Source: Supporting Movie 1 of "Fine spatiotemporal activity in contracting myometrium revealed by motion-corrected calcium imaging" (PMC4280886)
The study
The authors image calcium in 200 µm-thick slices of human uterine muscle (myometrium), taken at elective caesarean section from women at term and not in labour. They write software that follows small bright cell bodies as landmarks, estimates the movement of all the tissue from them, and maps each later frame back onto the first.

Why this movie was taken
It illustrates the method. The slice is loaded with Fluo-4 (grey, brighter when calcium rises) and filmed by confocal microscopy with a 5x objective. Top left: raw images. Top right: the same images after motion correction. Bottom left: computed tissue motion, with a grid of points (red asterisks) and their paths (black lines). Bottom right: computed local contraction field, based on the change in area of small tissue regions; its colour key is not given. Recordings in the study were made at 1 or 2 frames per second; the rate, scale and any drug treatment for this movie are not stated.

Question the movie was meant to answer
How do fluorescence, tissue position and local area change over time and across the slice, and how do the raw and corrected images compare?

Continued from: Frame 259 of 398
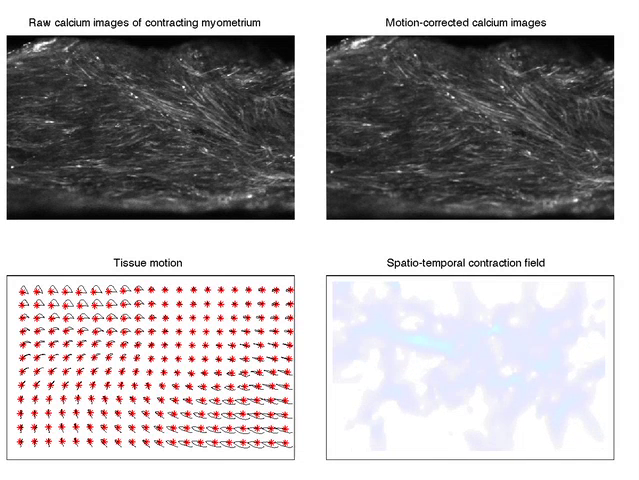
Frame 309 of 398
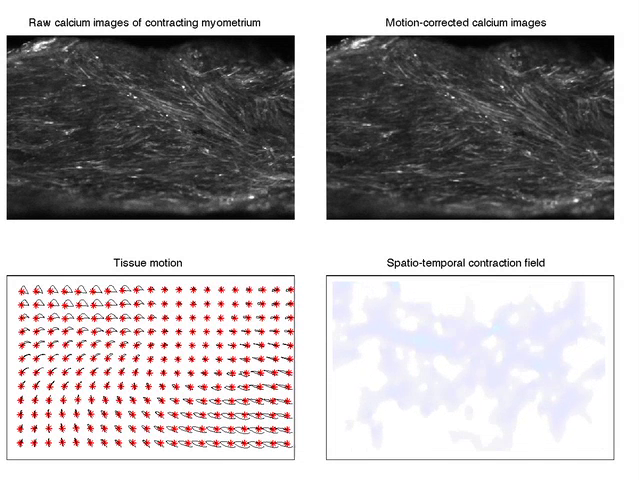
The myometrium is in the slow tail of relaxation, with a minority of its shortening left to recover: about three tenths near the convergence and a tenth at the upper far side. Both ends still separate along their earlier return paths, and the lower far side settles further toward the lower edge, but the ends move less than in the previous interval. This slowing is what passive recoil should give: as stretched connective tissue nears its resting length, the restoring force shrinks while viscous drag remains. A few slowly detaching cross-bridges could produce the same tail.

The last concentrated strain, along the fan's flank, fades without moving elsewhere, leaving weak, diffuse area loss of about 4%. It still covers far more tissue than the faint patches seen at rest, so it is more than tracking noise.

Fluo-4 in the bundles dims only slightly, so calcium clearance looks nearly finished. No bundle brightens anew, so there is no sign of another coordinated burst; the membrane has probably repolarized, although Fluo-4 cannot show that directly. The rounded cell at the lower far side, lit since before the fast calcium fall, now fades away in place, perhaps leaking its dye or slipping out of focus; its time course belongs to that one cell, not the tissue.

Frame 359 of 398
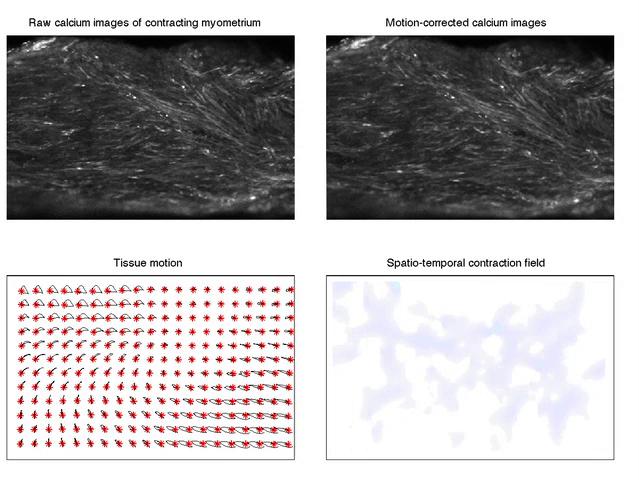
The myometrium has almost finished relaxing and is settling back to rest. Landmarks at the upper far side and near the convergence creep only marginally further along their return paths, so the tail of recoil has slowed again, as expected when little stretch is left to drive it. The last trace of strain along the fan fades and loses its core. What remains is weak, patchy and fluctuating, though it still seems more widespread than the faint patches before the contraction. That could be a little unrecovered shortening or tone, slight lasting rearrangement of the tissue, or accumulated landmark error. A small spot at the upper far corner stands apart from the bundles and is probably an edge error.

Fluo-4 is essentially steady and no bundle brightens anew, so calcium removal and leak are probably back in balance. This quiet resembles the earlier rest, and would suit a pause between phasic contractions, although no second contraction has been seen.

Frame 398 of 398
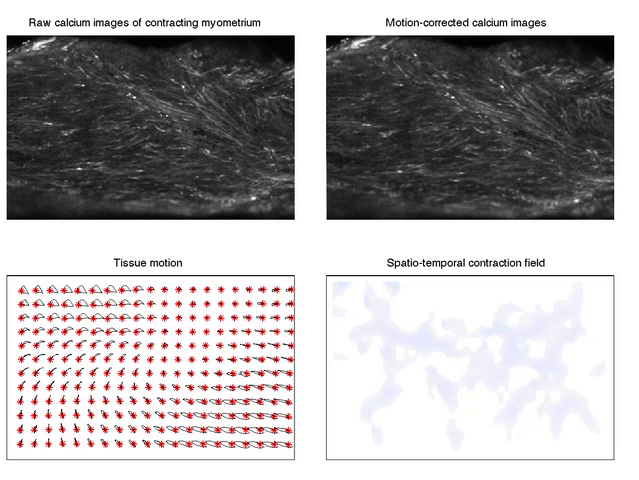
The myometrium is close to rest and still settling at the end of the recording. Fluo-4 is back at its starting level in the fan, the lengthwise bundles and the splayed cluster, with no bundle brightening as a unit, so calcium leak and removal are probably balanced. Landmarks creep a little further home. Most of the shortening was reversible, but about a fifth of the travel near the convergence remains, so raw and corrected images do not yet coincide there.

The remaining weak area loss, about 3% on average, flickers in outline while slowly shrinking: it covers nearly a third of the tissue at the start of these frames and under a quarter at the end. This continuing decline, in step with the creeping landmarks, favours unfinished viscous recoil or fading tone over permanent rearrangement, although accumulated tracking error could add to it.

Across the movie, calcium rose before shortening and fell before relengthening, and widespread calcium produced uneven local strain. About 230 frames after calcium began its faster fall, no second burst has appeared. The movie therefore shows one complete calcium transient and a nearly complete mechanical cycle, but cannot establish whether this slice contracts rhythmically.

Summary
Myometrial myocytes are electrically coupled. In this tissue generally, action potentials open L-type channels, and calcium-calmodulin activates myosin light-chain kinase. The slice rested through frame 68, with at most a 2–4% creep in Fluo-4 at the end. At frame 69, calcium rose throughout the slice within about one scan, reached about 80% of its peak gain by frame 75 and crept up to a plateau near frame 100. Shortening was first clear at frames 71–72, fastest at once, about 60% complete near the convergence by frame 79 and nearly complete by frame 131, with roughly 11% mean area loss. Calcium fell faster from about frame 166 and had halved by frame 176. At frame 192, about 30% of the calcium gain but 70% of the shortening remained. Relengthening continued to the end, leaving about a fifth of the displacement near the convergence. Calcium stayed above half its peak for about 106 frames, or 53–106 s at the study's 2 or 1 frames per second; spontaneous transients in similar slices averaged 33–49 s (PMC4503816). Mechanical lag on both limbs probably reflects myosin phosphorylation, cross-bridge detachment and viscoelastic tissue. One contraction was seen. The longer recording of this slice shows no second burst through frame 879, though Fluo-4 creeps up again in its last 15 frames, so rhythm remains unknown.

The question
The movie answers this mostly. Frames 68–72 show calcium rising everywhere before clear movement, and frames 166–192 show it falling while tissue stays largely shortened. The slice's ends draw together, and return paths form loops by frame 398. The contraction field marks area loss: the grid's own squares shrink where it is strong, by about 30% in its core at frame 167. Correction works visibly: a bright landmark beside the fan is displaced in the raw image at frame 167 but holds its frame 1 position in the corrected one; near the convergence some displacement is left. The brightening and dimming persist after correction, so they are not simply displacement. Missing are calibrated calcium, force, depth motion, a colour scale and certain timing. Line-by-line scanning hides any starting site, the brightest tissue is clipped, and an abrupt focus may be mistracked.

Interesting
1. Shortening far outlasts raised calcium (frames 176–259). Slow cross-bridge detachment, calcium sensitization or viscous recoil could explain it. The lag is clear; its cause is not. Measure force with myosin light-chain phosphorylation, inhibit Rho kinase, and compare recoil of passively compressed slices.

2. Area loss forms narrow bands along the fan's far flank and toward the shorter bundles, yet local area loss hardly correlates with the local Fluo-4 gain. Bundle direction, stiffness or connective tissue may focus strain. I am fairly confident in the bands, less in single foci. Track independent surface beads, and map collagen and fibre direction by second-harmonic imaging.

3. Calcium rises within a few frames but falls over tens of frames, both starting almost together everywhere. Two rounded cells break step: one loses its signal for good around frames 150–172, another lights up near frame 160 and fades by about 310. Shared onset and fall suggest tight electrical coupling; the lone cells may be damaged and leaking dye. The asymmetry is certain, the cell fates a guess. Film faster with a voltage dye and a ratiometric calcium indicator, block gap junctions or sodium–calcium exchange, and add a membrane-integrity dye.

